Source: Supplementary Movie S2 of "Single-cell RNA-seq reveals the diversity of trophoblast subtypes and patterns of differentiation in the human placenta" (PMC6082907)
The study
The authors sequence RNA from single cells of first- and second-trimester human placentas to sort them into types, and test selected genes by staining and in cultured cells. One such gene encodes Syncytin-2, a membrane protein known as a mediator of cell-cell fusion.

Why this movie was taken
It films living human 293T cells, a line that does not normally fuse, with cells overexpressing Syncytin-2 alongside cells that do not express it. The study's live-imaging plasmids carried EGFP (green) or mCherry (red), which fill and mark transfected cells; neither marks Syncytin-2 itself. Which colour marks which cells here is not stated, and only green is evident in the first and last frames. Inverted microscope, 20x objective, 37 °C, 5% CO2; images were recorded every 40 s. A small red time stamp at top right is hard to read. Single panel; no scale bar seen.

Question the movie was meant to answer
How do Syncytin-2-expressing and non-expressing cells behave towards each other over time, and does fluorescence distribution or cell shape change?

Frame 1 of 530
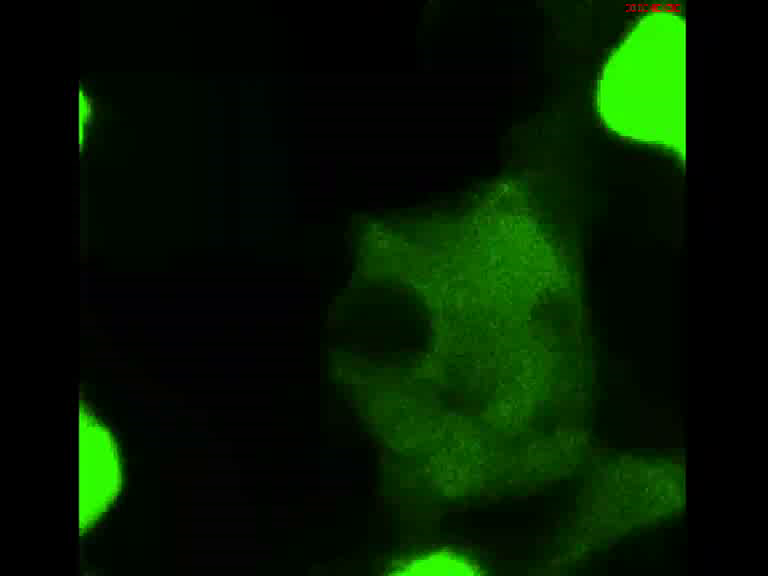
Syncytin-2 is an envelope protein from an ancient retrovirus that the placenta now uses to help cytotrophoblasts merge into the multinucleated syncytiotrophoblast. From other work, its surface subunit binds the receptor MFSD2A on a neighbouring cell, and its transmembrane subunit then drives the two membranes together. Here 293T cells, which normally stay separate, test whether Syncytin-2 on one partner is enough to fuse it with a cell lacking it. Soluble EGFP acts as a cytoplasmic tracer: if a pore opens and widens, it should drain from a bright cell into a dimmer one, and the shared membrane and cell shapes should then reorganise.

At the start, EGFP content differs sharply between cells. Several compact, intensely filled cells sit around a broad, angular, weakly filled cell or cell group, with another dim, elongated cell beside it. Such steep differences argue against open cytoplasmic continuity between the bright and dim cells, although very faint signal lies between the central mass and its bright upper neighbour, perhaps a thin, weakly labelled cell. The central mass could be one spread cell, overlapping cells or an existing syncytium. Its round EGFP-poor areas are probably vacuoles or gaps, since free EGFP usually enters nuclei. EGFP does not reveal which cells carry Syncytin-2.

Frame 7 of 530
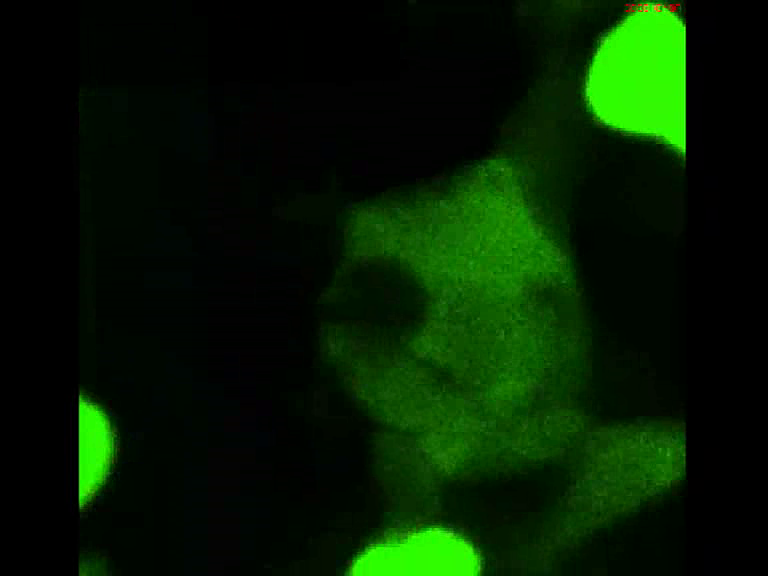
No cytoplasmic mixing is evident over these roughly three minutes: the intensely filled cells keep steep EGFP boundaries with their dim neighbours. A widening fusion pore should let a small soluble protein like EGFP spread within minutes, so open continuity between them remains unlikely, although close contact or an early, narrow pore would not show. A faintly labelled stalk beneath the central mass now visibly reaches the bright cell below it, marking possible contact but not transfer. Much of the apparent cell movement is shared drift of the field.

The central mass is remodelling internally. Its lower EGFP-poor area narrows steadily from a rounded patch to an oblique slit, the smaller one on the right becomes shallower, and the largest persists. Such quick reshaping fits a closing gap or fold, or a deforming vacuole, better than a nucleus, though a focus change could contribute. Actin-driven spreading or membrane flow may underlie it, but it is not proof of fusion.

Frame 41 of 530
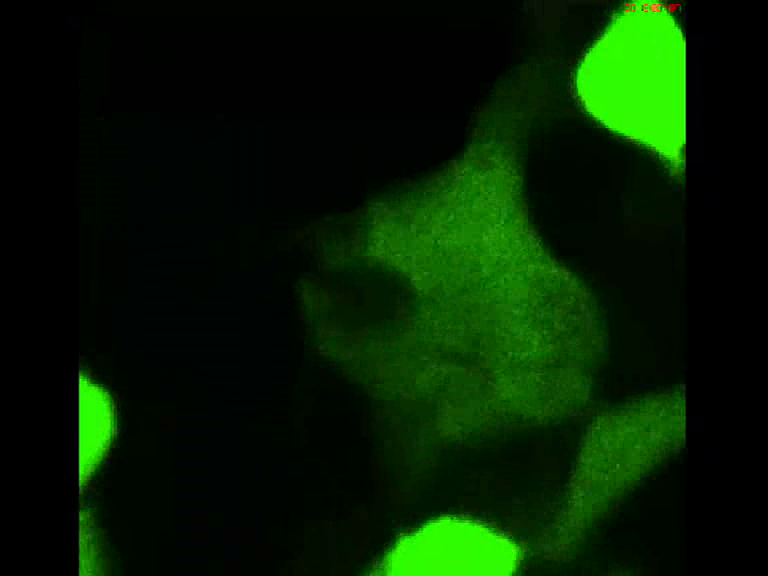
The central mass is changing shape without gaining detectable cytoplasm from its bright neighbours. Over about 15 minutes its upper corner draws into a tapered arm, continuous with the faint process above it, while its right flank bulges and the edge between them turns concave. Actin-driven protrusion and cortical tension, perhaps around an unlabelled cell in the dark space, would explain this. The arm passes beside the bright upper cell without a clear junction, and the stalk toward the lower bright cell fades, so that contact probably thinned or left focus. EGFP still drops steeply at both bright cells. Their saturated signal could hide a small loss, but the mass shows no sustained brightening.

The largest EGFP-poor area flattens as the cytoplasm above it thins, and a small ring-like vacuole appears at the upper corner, then fades. The lower slit has not simply closed: a shallow seam remains above the lower lobe, keeping a fold or overlapping cells plausible. The elongated neighbour sharpens but stays separated by a narrow dark gap.

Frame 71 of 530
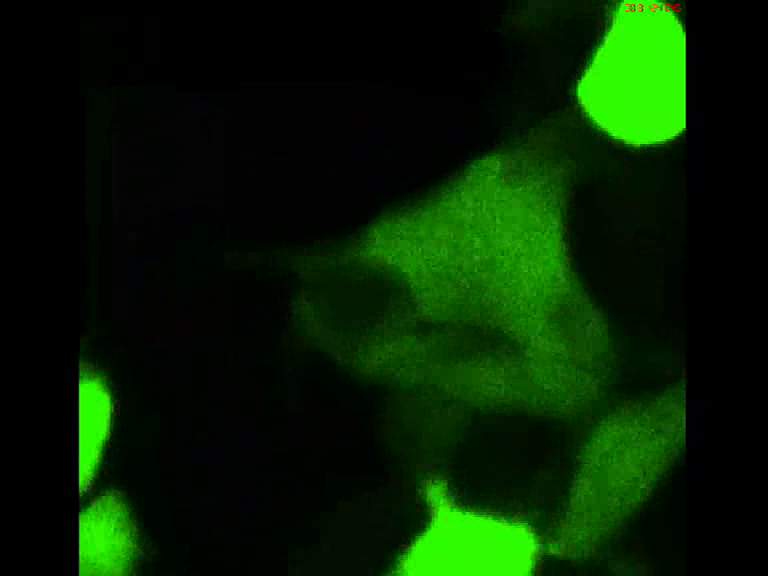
The central mass is redirecting its adhesions toward the bright upper cell, but the two still do not share cytoplasm. Over about 13 minutes its faint upper arm swings from passing beside that cell to pointing at it, becoming a broad, thin sheet that reaches close to its border. The bright cell first retracts a short tail, then forms a blunt corner facing the sheet, suggesting adhesion and tension between them. EGFP still drops steeply there, with no gradient spreading from the bright cell, so contact without an open pore fits best.

Late in the interval, the lower bright cell pushes a short, EGFP-filled protrusion toward the faint stalk beneath the mass, probably by actin-driven extension. This renews a possible contact site, but the stalk does not brighten.

The seam reopens into a lens-shaped, EGFP-poor area, which weakens the earlier closing-gap idea and favours a flexible fold, a boundary between overlapping cells, or a vacuole. Another thin process extends from the opposite side.

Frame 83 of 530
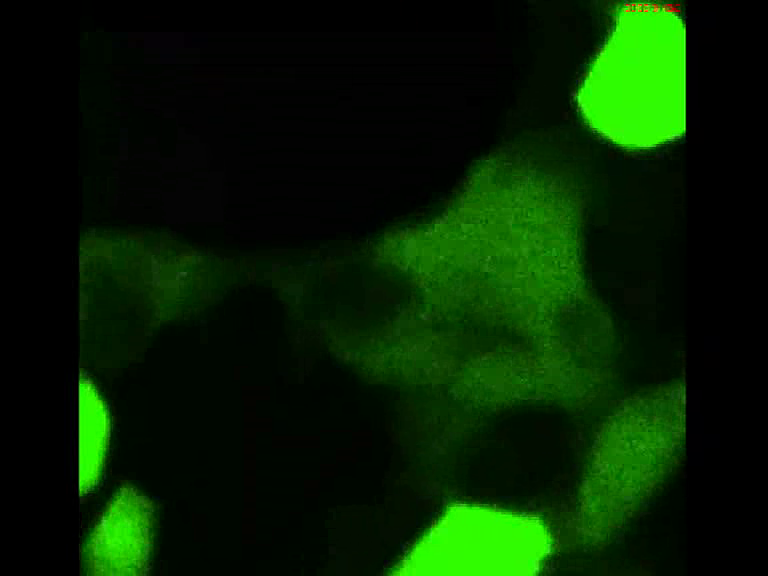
The central mass very probably fuses with a cell on its far side, the first convincing cytoplasmic mixing here. A neighbour that was almost invisible begins to fill with EGFP early in this interval, where the thin process had been pointing. The end nearest the mass gains signal first and the far end follows; filling continues for about five minutes and is still rising at the end. Over the same minutes the mass's upper body loses roughly a fifth of its EGFP, while the elongated cell does not dim in step. Loss on one side with gain spreading from that side on the other is what a small soluble protein does when a pore opens, and is hard to get from a dim cell merely coming into focus.

The lobe nearest the neighbour and the lower lobe dim little, so the upper body is the likelier donor and the lobes may be overlapping or separate cells. A faint bridge joins mass and neighbour under one smooth, concave upper margin, as expected if cortical tension acts across both.

The bright cells remain separate. The lower one withdraws its protrusion to a small point, so that contact was transient, and the sheet facing the upper one recedes without EGFP transfer.

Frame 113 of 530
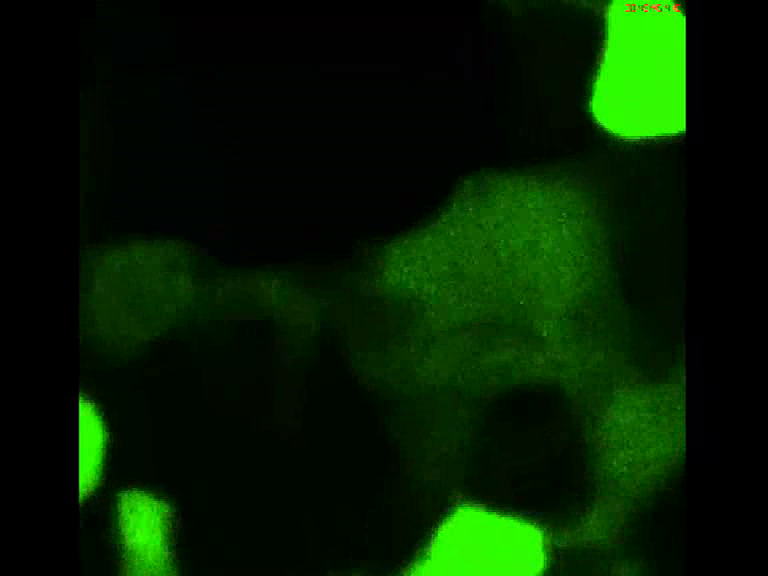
The newly filled neighbour reaches a plateau, as expected once a first burst of exchange slows. It gains EGFP for only about two more minutes, then holds at roughly half the mass's level for the rest of these 13 minutes. Its EGFP-poor interior fills, leaving a smooth, rounded body. This could be a nucleus or deeper cytoplasm equilibrating late, since EGFP passes nuclear pores more slowly than it spreads through open cytosol. The faint bridge becomes a broader band with a downward branch, as a widening cytoplasmic connection would, but a darker stretch beside the mass suggests the connection is thin or narrow, which could explain the remaining step in EGFP.

The mass dims further while its upper part rounds and spreads, and its internal EGFP-poor areas lose contrast, consistent with flattening and mixing. However, the elongated cell now dims too, late in the interval, and its border with the mass blurs. It may be starting to fuse, but bleaching or defocus could dim both, so it is no longer a clean control.

The lower bright cell extends a fine tip toward the elongated cell; neither intensely filled cell shows transfer.

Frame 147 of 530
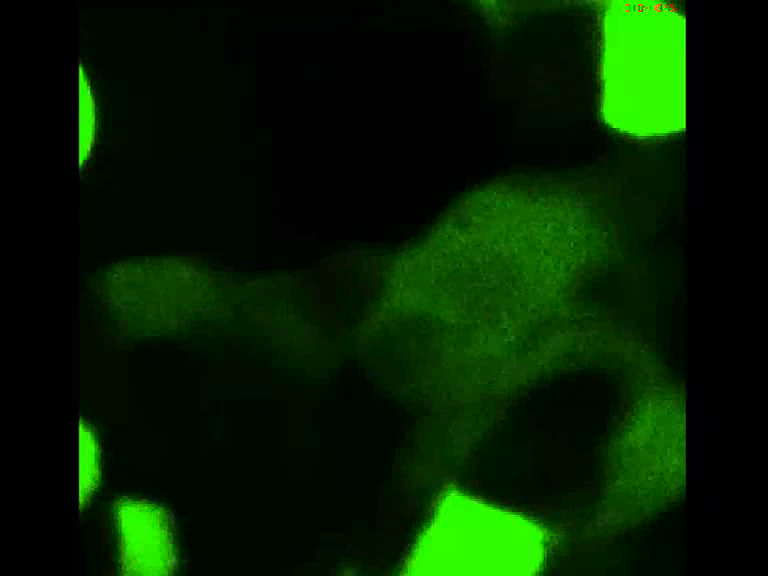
The probable syncytium is evening out its EGFP. Over about 14 minutes the partner brightens while the mass dims slightly, so the partner rises from about half to about three quarters of the mass's level. Exchange through the dim bridge would do this, though the partner also narrows and compacts, which raises its apparent signal. It shifts toward the mass as its band broadens and slants to the mass's lower lobe, fitting contraction through the connection; a dark pocket still separates it from the mass's upper part.

The mass and the elongated cell now also appear linked by a curved cytoplasmic band. EGFP-containing cytoplasm along the mass's lower flank arches progressively toward the elongated cell, while the dark space they border changes from rounded to an oblique oval, as if cortical tension acts along a joined or tightly adherent margin. Yet the elongated cell stays brighter than both the band and the mass and does not converge with them, so overlap or adhesion is more likely than fusion.

A new EGFP-poor pocket on the opposite flank may be a fold or vacuole. The lower bright cell raises a fine spike, then keeps a pointed corner toward the mass, suggesting renewed adhesion without visible transfer.

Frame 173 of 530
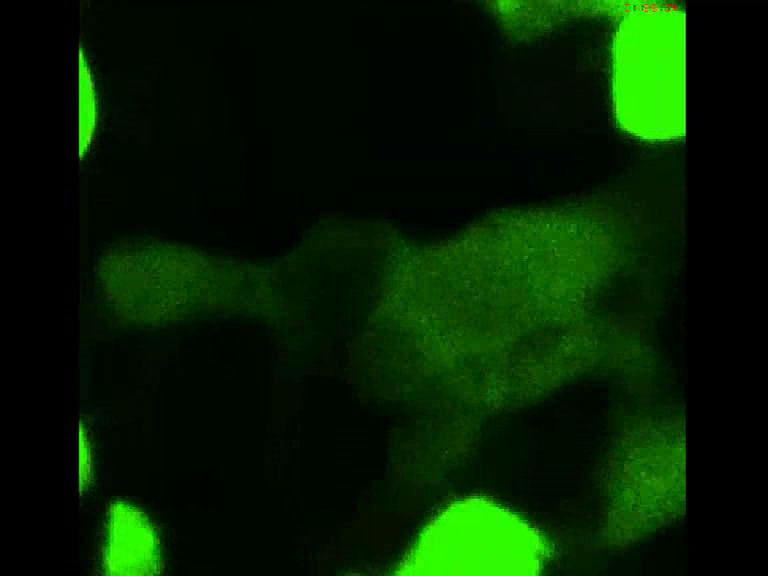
The partner and the mass now hold nearly the same EGFP level, about nine tenths over these 12 minutes, mostly because the mass dims. Such convergence supports exchange between them, although the mass is also flattening. The region between them reshapes: the dark pocket becomes a faint, rounded body with a slightly brighter rim, and its upper edge rises into a dome as the mass's top flattens and sinks. The partner's stalk now meets this body instead of slanting beneath it. It may be a thin, vacuolated part of the syncytium or a third, weakly labelled cell, so the earlier "bridge" may be more than one structure. Continuous cytoplasm with a large organelle is also possible.

The second fusion candidate weakens. The band along the mass's lower flank thickens, but a lens-shaped seam persists between them, favouring a fold or overlapping cell. The elongated cell retracts its tail and recedes from the band, staying brighter than it and than the mass, so EGFP has not equilibrated.

The lower bright cell loses its spike and rounds up, probably through adhesion release and cortical contraction, with no visible transfer.

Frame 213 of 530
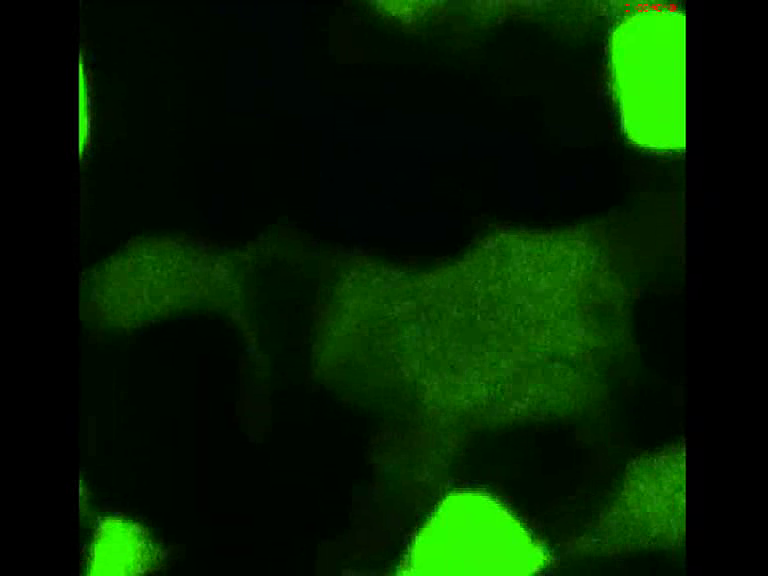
The central mass consolidates into a more compact, evenly filled body, its EGFP now matching its partner's, while it withdraws from its second fusion candidate. Over about 17 minutes the curved band reaching toward the elongated cell shortens and is absorbed into the mass's flank, mostly in the first half, and the EGFP-poor gap between the two widens. The elongated cell stays brighter than the mass throughout and instead tapers toward the lower bright cell. The earlier apparent link was therefore probably a protrusion or overlap rather than a fusion bridge. The lens-shaped seam largely disappears, though a short, faint line is present at the end, so a flexible fold remains plausible.

On the other side, the mass's lobe advances toward the partner, narrowing the dim body between them. That body's dome shrinks to a low peak with a thin upper strand, while the partner draws out a faint downward tail. Contraction through a shared cortex could pull them together, but adhesion alone could too. The visible bridge stays much dimmer than either cell, so any cytoplasmic connection here is thin or narrow, even though equal EGFP levels favour one.

The lower bright cell becomes angular beneath the faint stalk, suggesting tension at contacts, without visible EGFP transfer.

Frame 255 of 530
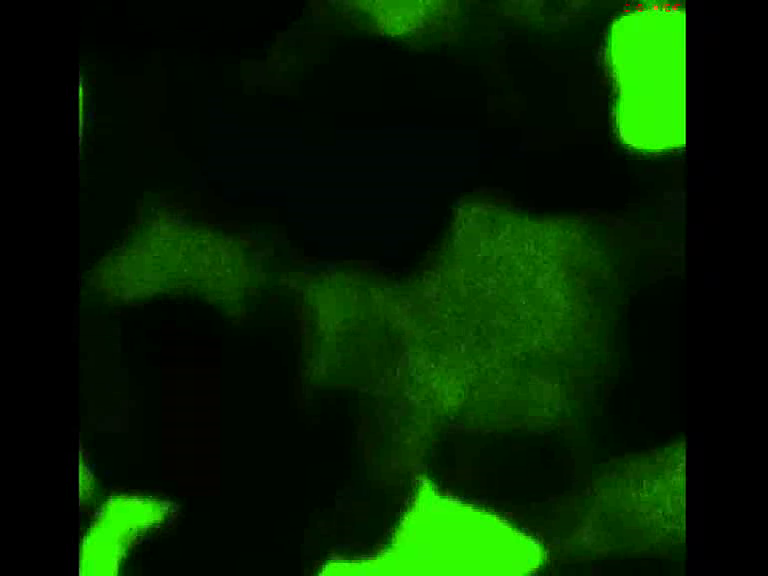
The central mass is being pulled into distinct lobes, so its recent compaction does not last. Over about 18 minutes its upper corner sharpens into a peak, the margin beside it sinks into a deeper concavity, and the lobe facing the partner develops a rounded, dimmer interior with a brighter rim, perhaps a vacuole, nucleus or separate underlying cell. Anchored corners with contracting cortex between them would explain this shape. The dim body between lobe and partner collapses, leaving a faint strand along their upper margin that begins to brighten late in the interval. EGFP stays nearly equal in mass and partner, as expected if they remain connected, though the strand itself does not prove open cytoplasm.

The lower bright cell sends out a fine spike and withdraws it, then late in the interval draws up a sturdier peak toward the mass's stalk while spreading a broad foot sideways. A patch at the stalk's root brightens before that peak forms, stays local with a sharp edge, and later shrinks. Thickened or overlapping cytoplasm fits better than EGFP transfer, which should spread through the mass.

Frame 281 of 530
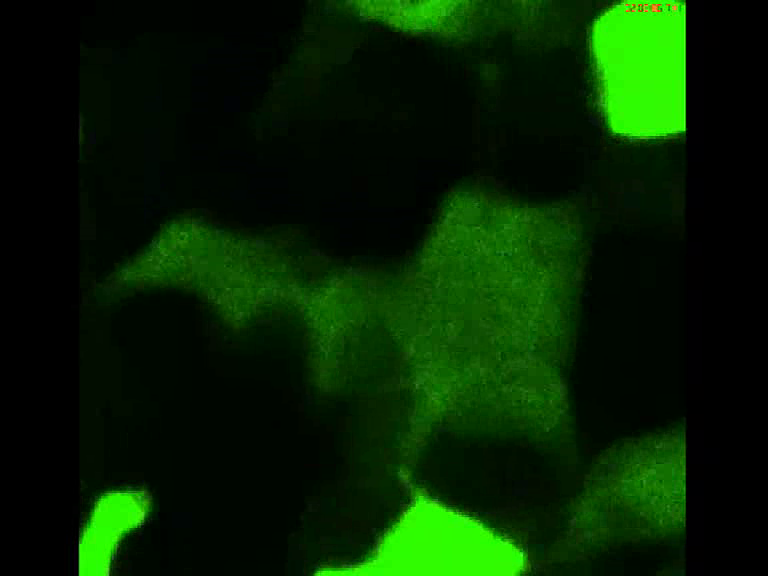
The mass and its partner are drawing together, and their cytoplasm now looks nearly continuous. Over about 12 minutes the partner moves toward the mass, against the slight drift of its neighbours, tapers at its far end and spreads EGFP-filled cytoplasm into the former dark stretch. The dimmest part of the link rises from roughly half to almost nine tenths of the cells' own level, and by the end a band of similar brightness meets the lobe under one concave upper margin. With EGFP already equal on both sides, this strongly favours a widened cytoplasmic bridge, though closely overlapping cells could look alike. The arched lower margins suggest cortex pulled between adhesions.

The lobe's dim interior keeps a sharp curved border, so that part has not equilibrated and may be a vacuole or separate cell. The mass's blurred outer flank becomes straight and crisp, consistent with retraction under tension, while its lower corner extends down toward the elongated cell.

The lower bright cell flattens its sturdy peak, then sends a fine, bent process to the stalk. The stalk's root dims rather than fills, so this is contact without visible EGFP transfer.

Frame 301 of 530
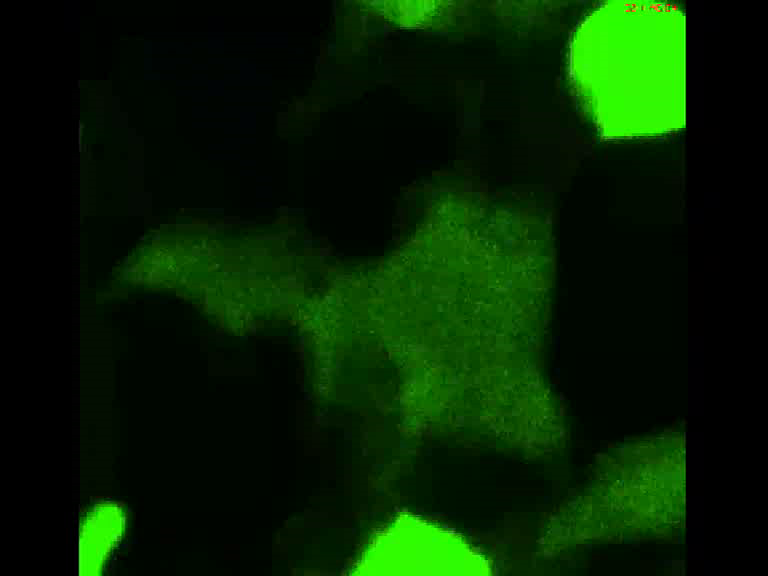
The mass is evening out internally, and its bridge to the partner stays open-looking but confined. Over about nine minutes, a domed, slightly dimmer zone in its lower lobe stands out behind a curved border, then blends in until the lobe is nearly uniform. The upper part of the dim interior in the lobe facing the partner also fills, leaving a smaller pocket. EGFP mixing through joined cytoplasm would explain both, but so would overlapping layers sliding or flattening.

The partner flattens its upper margin and holds position while its neighbours drift, so it still closes on the mass. A small EGFP-poor spot forms early at their junction and persists, confining the apparent connection mainly to the band below it, which keeps nearly the brightness of the cells it joins. The spot could be a vacuole or a remaining intercellular gap.

The lower bright cell loses its bent process within about three minutes, then withdraws its broad foot. The stalk stays faint, so this contact was again transient, without visible EGFP transfer.

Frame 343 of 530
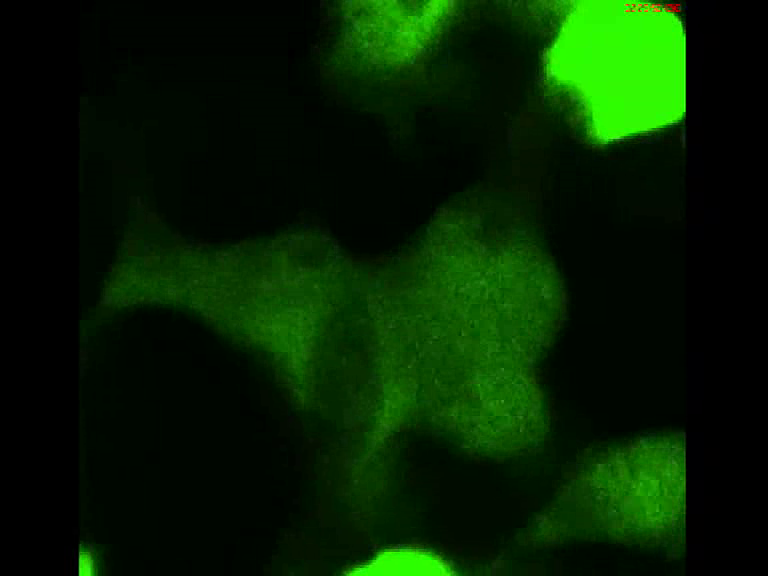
The mass and its partner now behave as one pulled sheet with EGFP-filled cytoplasm running between them. Over about 18 minutes the cusp on the partner's underside is steadily absorbed, turning two arches into a single smooth arc, as expected if cortical tension acts along one continuous edge; tightly adherent cells could also do this. For much of the interval the junction is almost as bright as the partner itself, before the lengthening pocket narrows it. The small EGFP-poor spot shifts from the junction into the partner's upper bulge and is enclosed by cytoplasm, so it is more likely a vacuole than the intercellular gap I considered.

The remaining dim pocket does not fill. It lengthens into a sharp-edged oval spanning most of the junction, perhaps a vacuole or an intervening cell; a nucleus is less likely, because EGFP usually enters it. The mass also brightens relative to the partner, probably because it thickens as the partner spreads, so their brightness no longer matches.

The mass's straight outer flank and lower corner relax into two rounded lobes, suggesting lost adhesion there. Its stalk sharpens and meets a fine tip from the lower bright cell, which then rounds up, again without visible EGFP transfer.

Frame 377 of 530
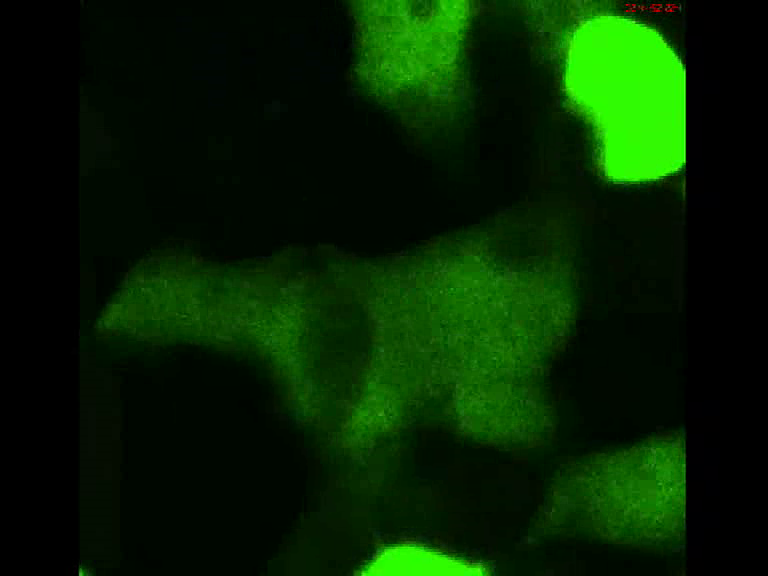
The mass and its partner are flattening their shared upper edge, which fits two bodies mechanically coupled under tension. Over about 15 minutes, mostly in the first half, the notch between them opens into a nearly straight, sloping margin. The partner retracts the thin point at its far end and fills out into a blunt end, while the mass extends a faint, thin sheet from its upper corner. The partner stays about a quarter dimmer than the mass, a steady difference that thickness could explain, and the oval pocket between them persists with a sharp border while the cytoplasm around it thins. The small EGFP-poor spot in the partner's bulge flattens against the upper margin and loses definition, like a deforming vacuole or fold.

The stalk's root thickens into a broad lobe as its fine process blurs, probably through cytoplasm drawing back. The upper bright cell moves toward the mass's sheet and rounds its pointed corner, while the lower bright cell loses a brief tip and spreads sideways. Both keep steep EGFP edges, so proximity still brings no visible transfer.

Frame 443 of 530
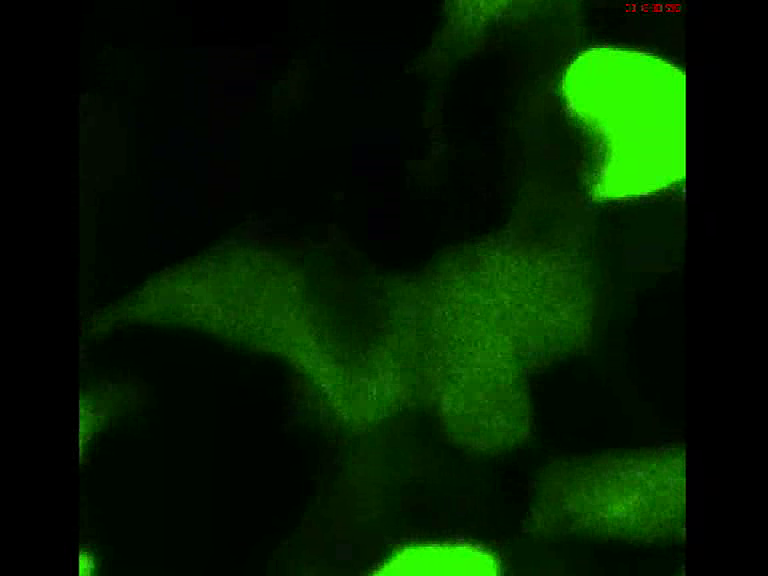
The mass and its partner now share a broader EGFP-filled link. Over about 29 minutes, the two arms flanking the oval pocket converge beneath it, then merge into an evenly bright, V-shaped band, as expected for joined cytoplasm under tension; tightly overlapping cells remain possible. The pocket widens into a wedge and loses its clear upper rim while the straightened upper margin dips into a notch again. That makes an enclosed vacuole less likely than I suggested, and favours a fold or a gap, perhaps holding a very dim cell. The partner draws its blunt far end into a long, thin process, probably anchored beyond the mass, while the mass's lower lobe rounds into a bulb.

The faint sheet climbs beside the upper bright cell, mostly in the first half, and that cell's flank later hollows into a hooked corner, suggesting contact and pulling. The sheet stays much dimmer than either neighbour, so it may be a separate cell, and neither intensely filled cell shows EGFP transfer.

